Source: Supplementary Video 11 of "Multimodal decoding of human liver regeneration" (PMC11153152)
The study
The authors profile healthy and acutely failing human livers by single-nucleus RNA sequencing and spatial methods, and use mice given an overdose of acetaminophen (APAP), which kills hepatocytes around the central veins, to study how the liver repairs itself.

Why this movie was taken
It is one of a set of close-up intravital movies of the injured liver in living, anaesthetised Hep;tdTom reporter mice, within 36-42 h after APAP. Hepatocytes express cytoplasmic tdTomato (red) after hepatocyte-specific Cre delivery by AAV8; other cells are not labelled. Single panel, multiphoton microscopy through a coverslip held on the exposed liver. The methods give z-stacks (40-50 µm) every 10 min for 6 h; the exact span of this clip is not stated. The printed clock starts at 0:00:00, and the first and last usable frames both show that time, so the clip may repeat or hold. The label "Necrotic region" and the white arrowheads were added by the authors; the arrowheads mark places to watch. Scale bar 5 µm.

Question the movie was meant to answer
What do hepatocytes bordering the necrotic region do over time, in shape, edge and position?

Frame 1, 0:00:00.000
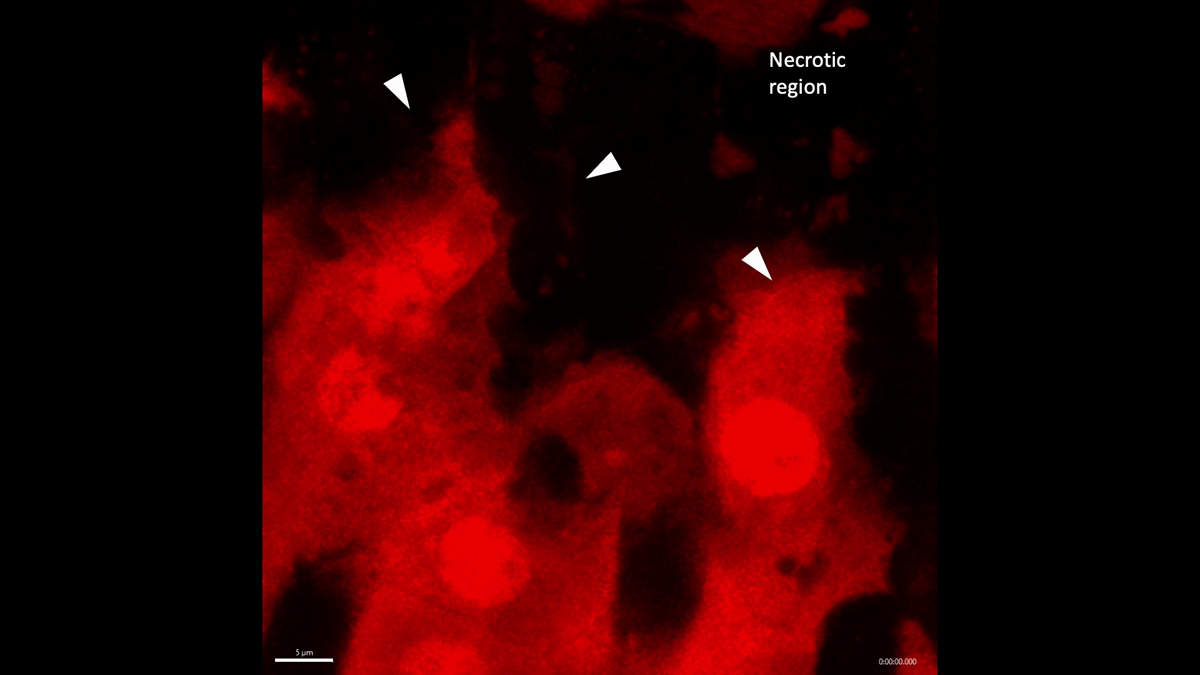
Surviving hepatocytes here border a field of dead ones in a living mouse liver. Hepatocytes normally form adherent plates separated by blood-carrying sinusoids, and those around the central vein are rich in the enzymes that turn acetaminophen into the reactive metabolite NAPQI. Overdose exhausts their glutathione, damages their mitochondria and kills them by necrosis, while cells farther from the vein survive. The movie asks whether these border cells hold still or reshape and advance into the gap; the same study links wound closure to a migratory hepatocyte state.

At this moment the survivors still hold tdTomato throughout cytoplasm and nucleus, so their membranes are probably intact. The necrotic region retains only scattered fragments, as expected if dead cells leaked their protein, though its darkness could also hide unlabelled immune and endothelial cells. Dark channels between the survivors are probably sinusoids.

The border is already uneven. One hepatocyte tapers into a narrow projection toward the dead tissue, another presents a broad, blunt front with its large round nucleus set well behind, and a dimmer cell between them has a rounded margin. The middle arrowhead marks nearly empty space. These shapes suggest polarised, motile cells, but one frame cannot separate extension from retraction or passive deformation.

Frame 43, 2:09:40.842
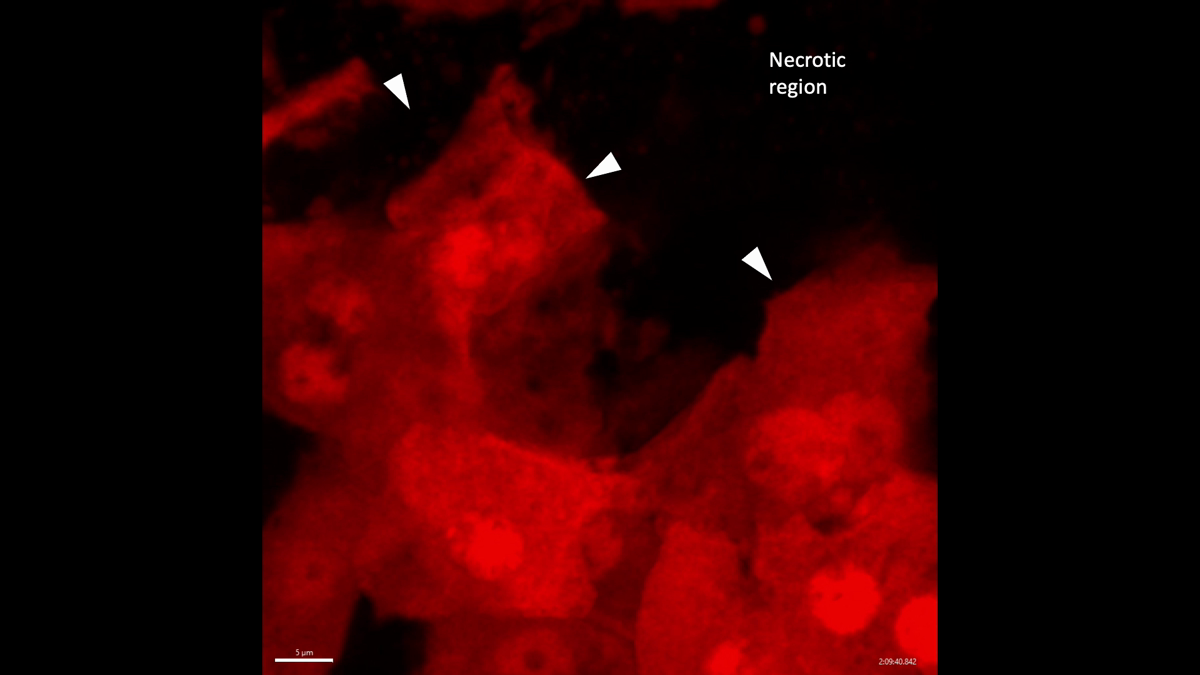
The border hepatocytes reshape, but only late in this interval does one clearly spread into the necrotic gap. The tapered cell's narrow projection gives way to an angular front that reaches the once-empty middle arrowhead, its corner moving about 6 µm in the first 50 minutes. Nuclei of neighbouring hepatocytes move about 5 µm the same way, over 3 µm of it in the first ten minutes, so the whole tissue has slid and the cell has pushed ahead little, if at all. Its paired nuclei, common in hepatocytes, lie close behind the front, and a thin strand trails back toward its neighbours, perhaps a stretched attachment.

Between about 1:50 and 2:00 a sheet of cytoplasm some 4 µm deep fills this cell's hollow flank while nearby nuclei hold still. That fits actin-driven protrusion, though actin is unlabelled.

The blunt-fronted cell widens from about 9 to 14 µm by 1:10 with no forward gain. Meanwhile the dark channel narrows, the rounded cell is lost and new nuclei appear step by step, so the view is moving to another depth, and sinusoid closure or cell crowding cannot be inferred.

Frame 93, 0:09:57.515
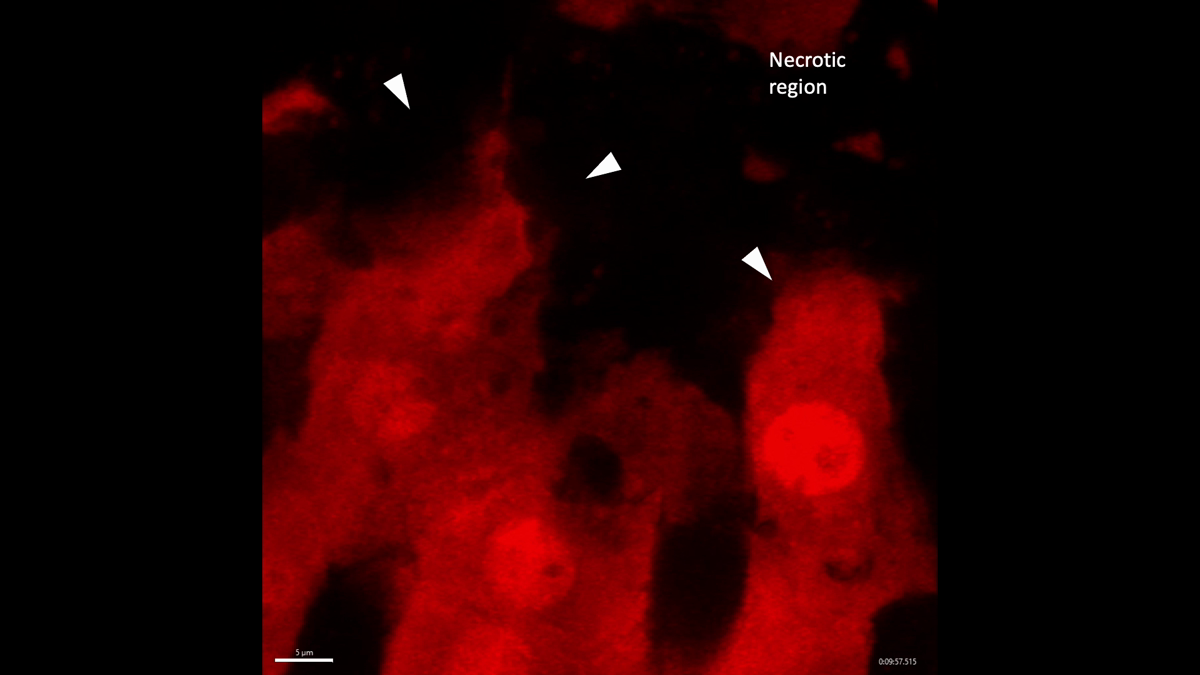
The tapered hepatocyte enlarges its flank. From about 2:10 to 4:00, its front at the middle arrowhead holds, while the opposite flank swells at about 2 µm per hour from a nearly straight edge into a rounded lobe that reaches the first arrowhead, then stays there to about 4:40. The lobe is dimmer than the cell body and smoothly convex, which fits a thinner sheet or a pressure-driven, bleb-like bulge better than the taut, straight-edged front. A fluid-filled compartment is unlikely, since the lobe keeps well over half the body's tdTomato signal. The paired nuclei barely move, so this is spreading around an anchored cell body rather than whole-cell migration.

The blunt-fronted hepatocyte gains little ground, but its leading edge rounds into a dome with a sharp, hooked far corner, perhaps an adhesion point.

tdTomato dims in all cells, including those away from the border, so photobleaching or a loss of imaging depth is likelier than membrane leakage. The clock then restarts: the narrow projection at 0:09:57 is a replay of the early state, and no hepatocyte has retracted.

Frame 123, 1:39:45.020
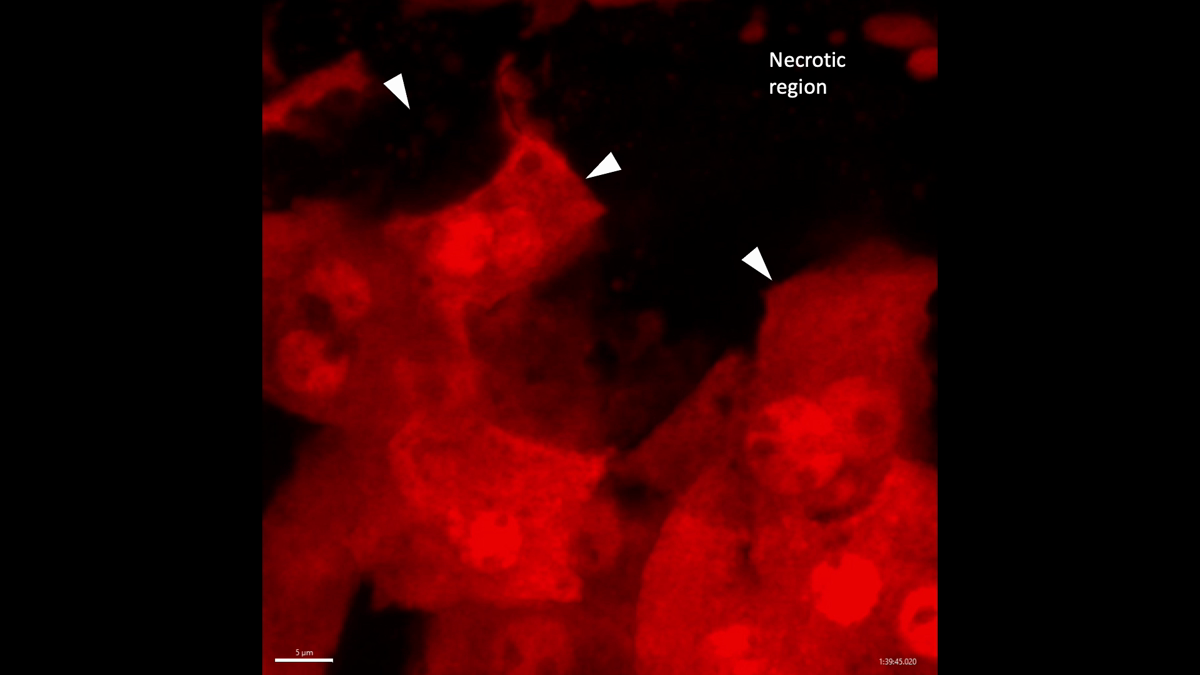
This interval replays the early reshaping rather than showing a new response, and little of it is an advance into the gap. The tapered hepatocyte already has an angular corner by 0:10, which sharpens as its paired nuclei and two more nuclei in the adjoining hepatocyte come into view by 0:50, so the slice through the cell is changing. The corner moves about 3 µm by 0:50 and 2 µm more by 1:40, but neighbouring nuclei move about 2 µm the same way in each period. At most 1 µm is left for protrusion, and the depth change could account for it. The firmer finding is a sustained, taut front, consistent with an anchored, contractile edge.

The blunt-fronted hepatocyte offers better evidence of spreading: from about 0:30 to 1:10 it widens from roughly 10 to 14 µm, starting with a new near corner that appears within ten minutes while its nucleus stays visible. Once the view stabilises, from about 1:20, both flanks hold. Its second nucleus, present by 1:20, more likely reflects a binucleate cell or an overlapping neighbour than division, since no mitotic figure appears.

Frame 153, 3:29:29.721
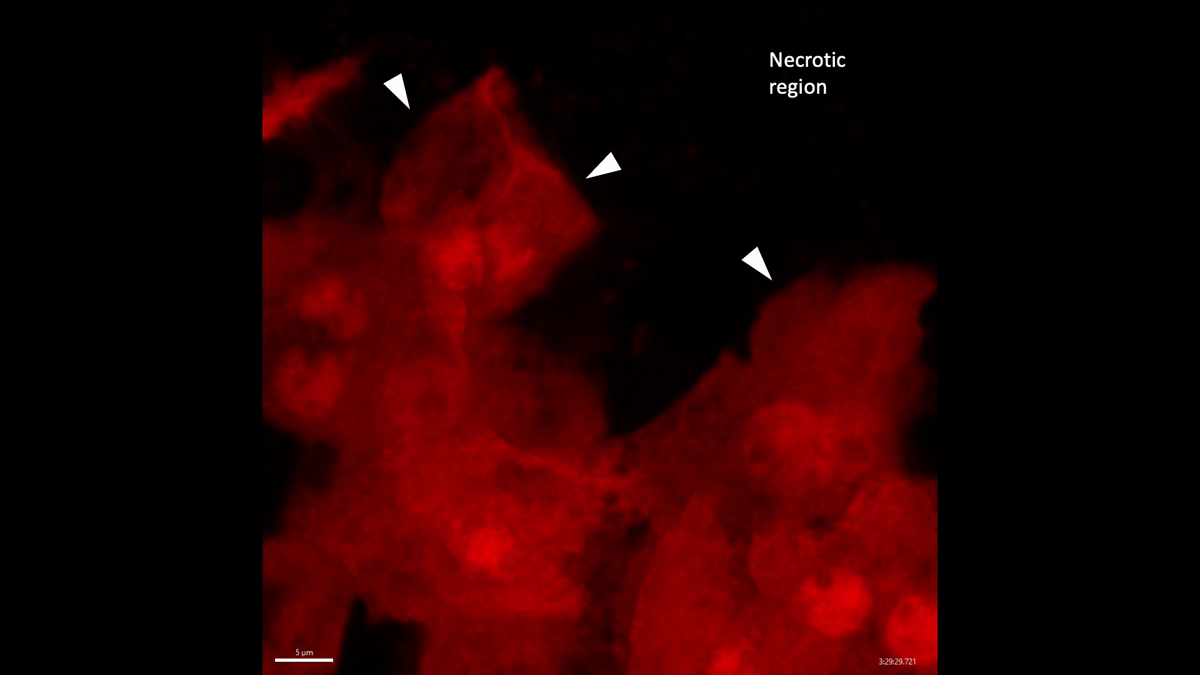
The tapered hepatocyte fills the bay between its cell body and a thin spike already reaching into the necrotic gap. Its concave margin holds until about 1:50; by 2:00 a sheet roughly 4 µm deep spans from the body to the spike's tip, with a nearly straight edge. That edge then creeps out and bows, reaching about 7 µm beyond the old margin by 3:30, while nearby nuclei and the angular front drift roughly 1 µm the other way. Drift therefore cannot explain the gain, and a focal shift probably explains only part of it because nuclei here and in neighbouring cells stay visible through the ten-minute step.

The spike probably serves as an anchor for a spreading sheet. Slow growth over more than an hour favours such a sheet over a bleb that expands and retracts quickly, but blebs in migrating cells can be stabilised instead of retracting (PMC3989058), so the shape alone does not decide. The bright ridge between dim sheet and thicker body could mark the former margin, or a border with an overlapping neighbour.

The blunt-fronted hepatocyte rounds its edge without advancing, so spreading here is local rather than coordinated along the border.

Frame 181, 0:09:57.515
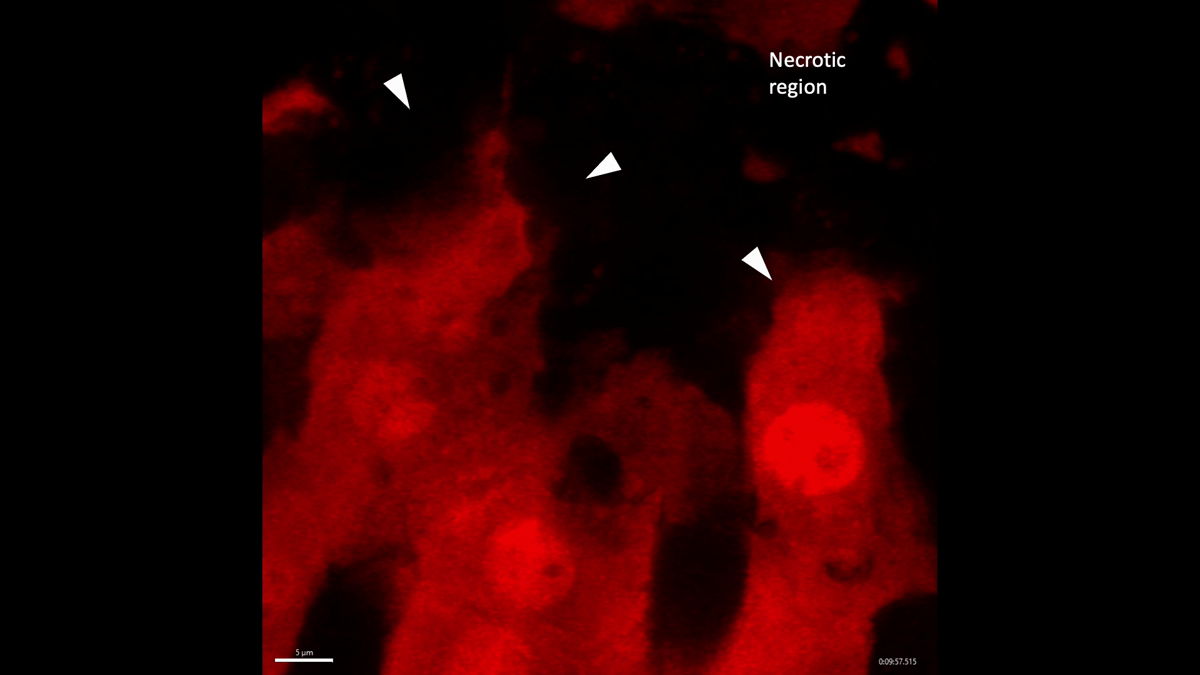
The tapered hepatocyte finishes its gain and then consolidates it. From about 3:30 to 4:00 the edge of its lobe moves out roughly 1 µm more, then keeps its outline to 4:40, so slow spreading was probably followed by anchorage. The lobe darkens in step with the cell body, which fits bleaching rather than thinning, while the ridge toward the spike's tip thickens and brightens relative to the body. That could be a sturdier margin, though an overlapping neighbour remains possible.

Within about ten minutes, dim, ragged cytoplasm appears in the notch beneath the angular front and persists. A neighbour's thin margin may be filling in, but nucleoli in nearby nuclei change too, so a focal shift is as likely. My sustained taut front is therefore weaker: its straight underside no longer stands clear.

The blunt-fronted hepatocyte smooths two shallow humps into one dome without advancing.

The clock then restarts, and the narrow early shapes are a replay, not retraction. Against them, the blunt front has widened from roughly 9 to 14 µm, partly through the earlier depth change.

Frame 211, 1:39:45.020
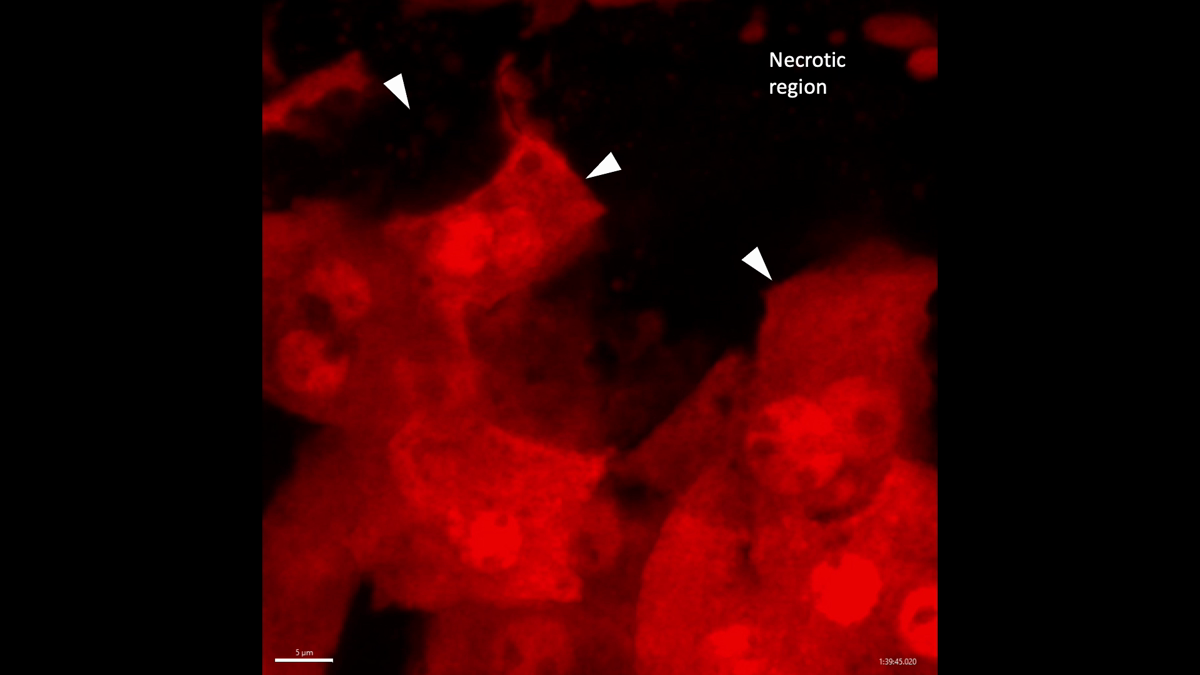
This replays the early reshaping, and it shows how little of the tapered hepatocyte's movement is its own. Between 0:10 and 0:50 its corner moves about 3 µm while neighbouring nuclei move about 2 µm with it. From then to 1:40 its corner and its paired nuclei move together by about 2 µm, best read as drift, or the whole cell being carried along. Meanwhile its tapered tip blunts, leaving a faint, curled strand beyond, which could be a retraction fibre or a protrusion leaving focus.

The blunt-fronted hepatocyte widens from roughly 9 to 13 µm by 0:50 while its original nucleus is still visible. That favours some real spreading, although the nucleus blurs as depth changes. Its front is jagged at 0:50–1:00 and smoother from 1:20, probably as uneven protrusions merge or the plane settles.

The dark channel narrows by 0:50 and shrinks to a wedge by 1:00, with new nuclei appearing afterwards. That favours a gradual focal shift over sinusoid collapse.

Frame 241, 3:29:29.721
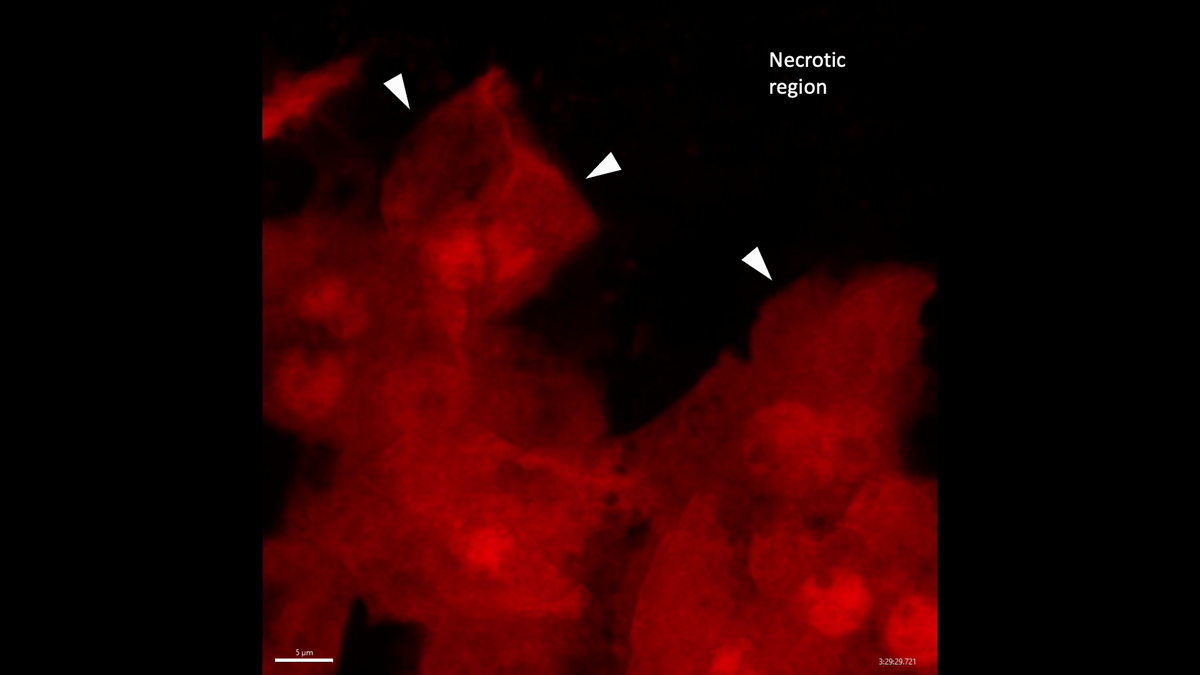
The tapered hepatocyte spreads in two phases, which this replay separates clearly. Its hollow flank is unchanged until about 1:50 and filled by roughly 4 µm at 2:00, creating a rounded corner beside the cell body. Over the next 90 minutes that corner holds while the edge between it and the spike's tip bows out about 3 µm more, at a steady 2 µm per hour. Two fixed points with a slowly bulging span fit a sheet advancing between adhesions, probably by actin-driven protrusion.

The new lobe starts at about half the brightness of the cell body, rises to about 70% by 2:30, then settles near 60–65%. It therefore thickens or comes fully into the slice at first, and its later fading mostly follows the bleaching of the whole cell; only the part nearest the body dims further. The ridge emerges there and follows the old spike, making a reinforced spike likelier than a neighbour's border.

The dim cytoplasm below the angular front persists to 3:20 and is much reduced by 3:30, which a focal shift or a neighbour's margin withdrawing could each explain. The blunt-fronted hepatocyte still gains no ground.

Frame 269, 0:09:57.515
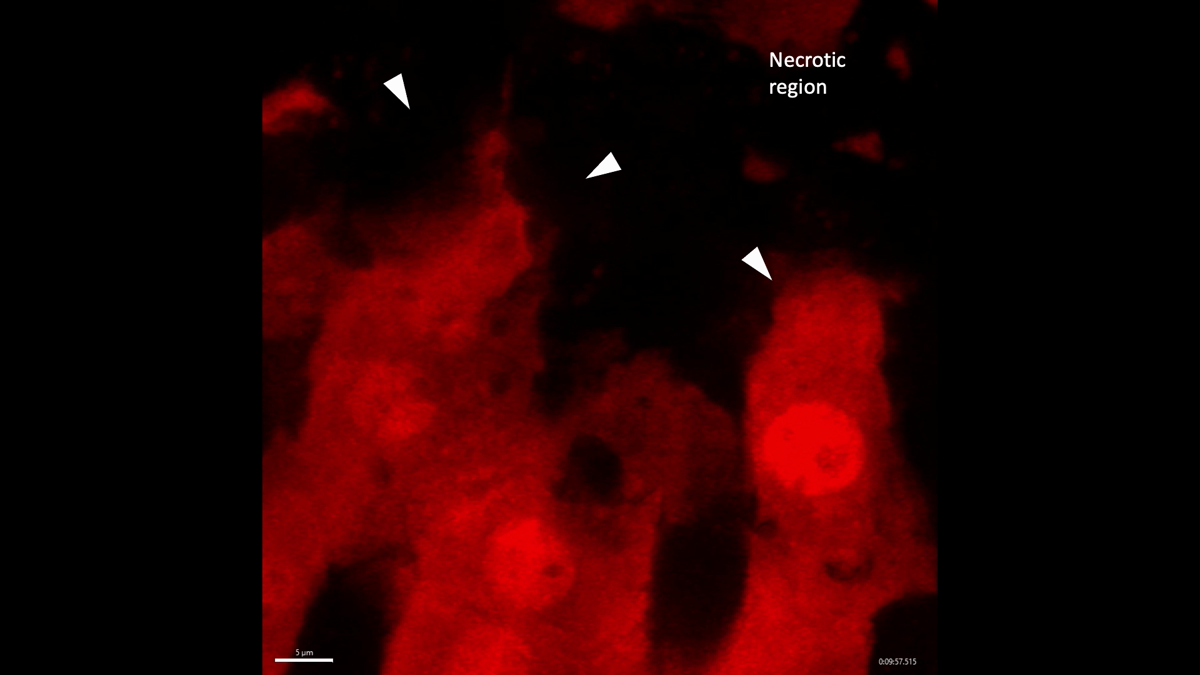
The tapered hepatocyte ends its spreading and holds the ground gained. From about 3:30 to 4:00 its lobe gains a last 1 µm, then keeps its outline to 4:40 while its nuclei stay put, and the margin toward the spike's tip stays bright as the rest of the cell fades. That fits an anchored sheet. The blunt-fronted hepatocyte's edge only smooths, and ragged cytoplasm returns below the angular front, as before.

The restart gives a check on that front. At 0:00 this hepatocyte already has a corner with a straight underside, and a bright, probably nuclear patch behind it; both are still traceable, though blurred, at 0:10. The 4:40 corner lies roughly 7 µm farther along, but the nucleus of the blunt cell and other landmarks are displaced by about 5 µm the same way, over 3 µm of it in the first ten minutes. If the patch is one of the paired nuclei, its similar shift is the tissue's, not the cell's own. Only about 2 µm of forward gain is left, and depth changes could account for that, so whole-cell advance is not supported here.

